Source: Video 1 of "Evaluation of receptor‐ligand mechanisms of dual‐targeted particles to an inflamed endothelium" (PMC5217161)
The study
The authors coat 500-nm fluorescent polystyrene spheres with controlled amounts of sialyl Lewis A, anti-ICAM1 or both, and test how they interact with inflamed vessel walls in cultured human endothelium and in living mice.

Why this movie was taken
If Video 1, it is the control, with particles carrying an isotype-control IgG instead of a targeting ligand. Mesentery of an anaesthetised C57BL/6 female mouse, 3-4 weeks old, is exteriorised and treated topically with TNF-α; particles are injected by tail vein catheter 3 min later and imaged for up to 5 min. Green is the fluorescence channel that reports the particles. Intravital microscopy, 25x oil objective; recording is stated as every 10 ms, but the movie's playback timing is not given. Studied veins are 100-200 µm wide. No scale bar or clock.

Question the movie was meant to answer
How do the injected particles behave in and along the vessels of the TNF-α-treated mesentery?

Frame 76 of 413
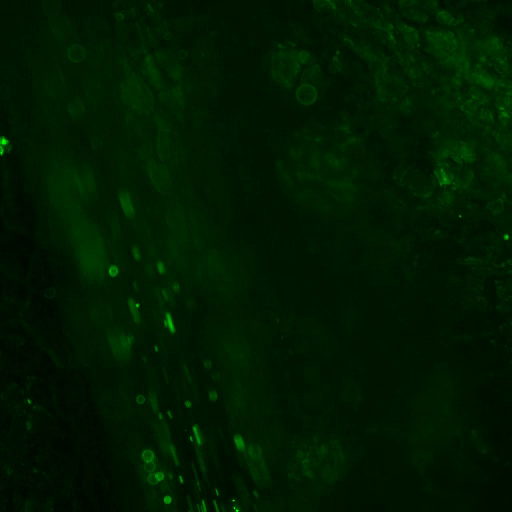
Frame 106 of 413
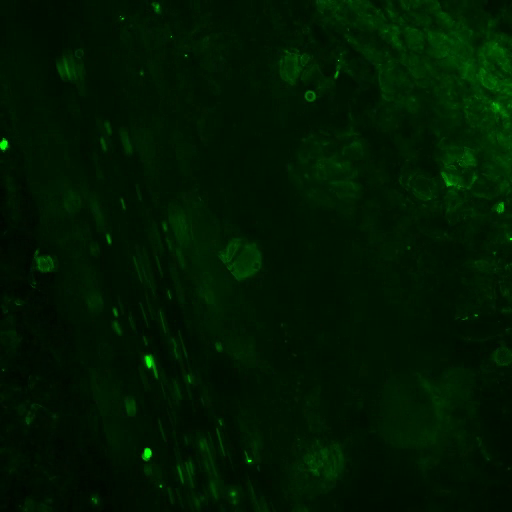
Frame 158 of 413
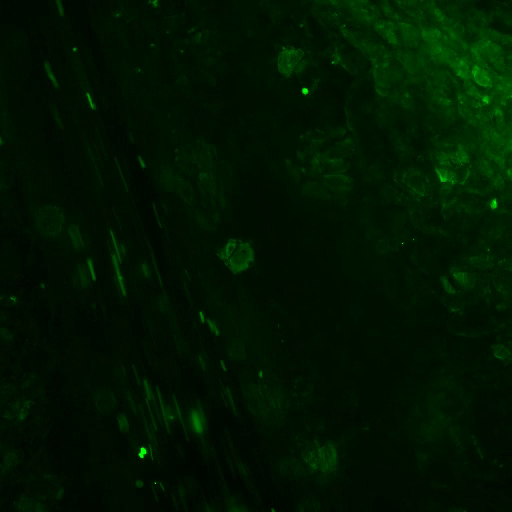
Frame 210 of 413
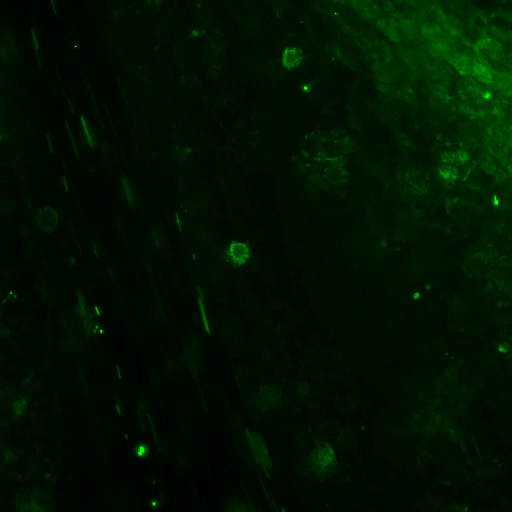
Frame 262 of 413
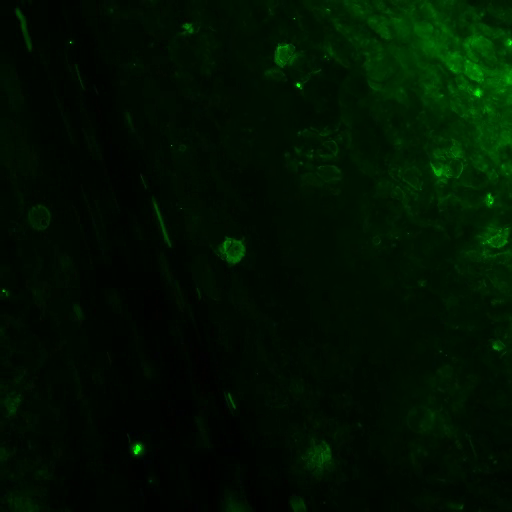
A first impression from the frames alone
The held lobed body appears to be a repeated stopping place for slow bodies. Frames: compact unstreaked bodies recur within a few body widths of the lobed body, for example in frames 76, 95, 154-165, 189, 212, 224, 283, 354 and 413, while most of the remaining wall stays empty. Most lie on the side from which slow movers seem to come, and most leave again; the persistent small dot there must be excluded. Known: adherent leukocytes or platelets can promote secondary capture, and obstacles alter near-wall flow. Inference: the first held body may locally slow or tether newcomers, so retention would be seeded at one site and not spread evenly over endothelium. A pre-existing selectin-rich patch is an alternative.

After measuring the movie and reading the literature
Slow bodies used that spot before the clump
Slow, unblurred bodies do gather on one short stretch of vein wall beside a stuck clump (73 detections against 36 on its other side), but they already did so before the clump settled (30 against 17), and afterwards they stay put no more often than chance, so this one movie gives little sign that the clump made the stopping place.

What failed or could not be run comes first. No neighbour-density test was possible in other movies (0 of 4), no optical sections exist to match depth, and nothing labels leukocytes, platelets or selectin. In the tests that could be run, the proposal that a held body makes a stopping place was not supported.

The spatial part is real. A lobed body is fixed on the left wall from about frame 75. Beside it, on the probable upstream side, lie 90 compact detections against 10-32 in other wall bins. With the persistent dot excluded, the upstream window holds 73 against 36 in a matched downstream window.

The excess was already present. Before the body was fixed the same windows held 30 and 17. A block bootstrap puts the after/before change at 1.17, interval 0.62-2.43: no detectable effect, but a moderate one is not excluded. Against my reading, frames 1-37 show no excess (5:6), bright bodies already cross the site from frame 38, the share in the last bin rises from 24.8% to 32.9%, and the ratio reaches 36:12 in frames 151-250. On the other side, it vanishes in frames 251-413 (5:7) with the body still present.

Stopping is also not shown. My first dwell figure had filtered out recurring bodies and is withdrawn. Without the filter, 3 of 73 bodies keep the same place within 3 px in an adjacent frame, against 3.2 by chance, and none lasts three frames. Allowing 10 px, 30 of 73 have a neighbour (chance 20.5), against 3 of 36 downstream, so slow passage there is real. Allowing 6 px, lingering was commoner before the body: 15 of 25 against 11 of 73.

The kymograph suggests a simple history: slow bodies move up the wall to the site, one arrests at frames 72-75, and another joins by about frame 80. That is one event. Whether wall adhesiveness, slow flow or focus makes the stretch is untested.

The file is very probably particle B, not control IgG: Fig. 2A panel B shows this field with the body in the same place. Figs 2, 3 and 4 plot particle B as rolling more than firmly held, so rolling and arrest are expected. None maps rollers around a held body.

The nearest paper opened, PMC3281875, describes capture on the downstream side of a held neutrophil, opposite to this excess. What remains new is at most one site in one vessel where slow passage precedes arrest. Low interest.

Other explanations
1. The held body slows or captures newcomers (first reader). For: 90 compact detections in the adjoining bin against 10-32 in others; slow lingering upstream 30/73 against 3/36 downstream; ratio 36:12 in frames 151-250; one merger at about frames 75-80. Against: ratio not detectably changed, strict dwell at chance (3 against 3.2), no excess in frames 251-413 (5:7) with the body still there. About 15% as main cause; a weak added effect remains possible.

2. Better focus at the frame bottom. For: focus varies along the vessel and over time; the excess is at the frame edge. Against: other lanes at the same level show no comparable jump, and the compact fraction also rises. No depth-matched test can be run without optical sections. About 10% as sole cause; likely contributory.

3. Bodies above or below the lumen. For: rings and dim bodies show several depths. Against: some slow bodies move along the vessel. About 5% as main cause; some counts are probably contaminated.

4. Pre-existing selectin-rich patch: one form of the preferred explanation; fits the earlier excess, but nothing is labelled.

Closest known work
- PMC3281875 (opened), nearest: reports that moving tumour cells tend to be captured by an adherent neutrophil on its downstream side, and measures local shear around held cells. Same: a held body in flow with newcomers. Differs: in vitro; here the excess is on the probable upstream side and was present before the body. Left as new: at most one site in one vessel where slow passage precedes arrest.
- PMC5217161 (opened, source): same field; rolling and arrest of particle B; no map of rollers around a held body.
- PMC4673595 (opened): review; adherent platelets and platelet-monocyte aggregates recruit flowing leukocytes. Same general idea; no particles, no single-site map.
- PMC10144907 (abstract only): particles divert neutrophil-platelet aggregates; not this test.
- PMC7548125 (abstract only): receptor clustering aids leukocyte capture; bears on a patch explanation.

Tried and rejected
- Dwell after removing bodies that recur: biased against finding dwell; replaced by unfiltered runs and a chance estimate.
- Single-frame Fisher test alone: detections are not independent; block bootstrap added.
- Straight flow-aligned coordinates: leave the curved vessel upstream; wall edge traced by eye from Fig. 2A panel B.
- Paired displacements for direction: ambiguous in frames 38-120.
- Duplicate frames: none.
- Not run: depth-matched control, neighbour map in other movies, molecular labels.

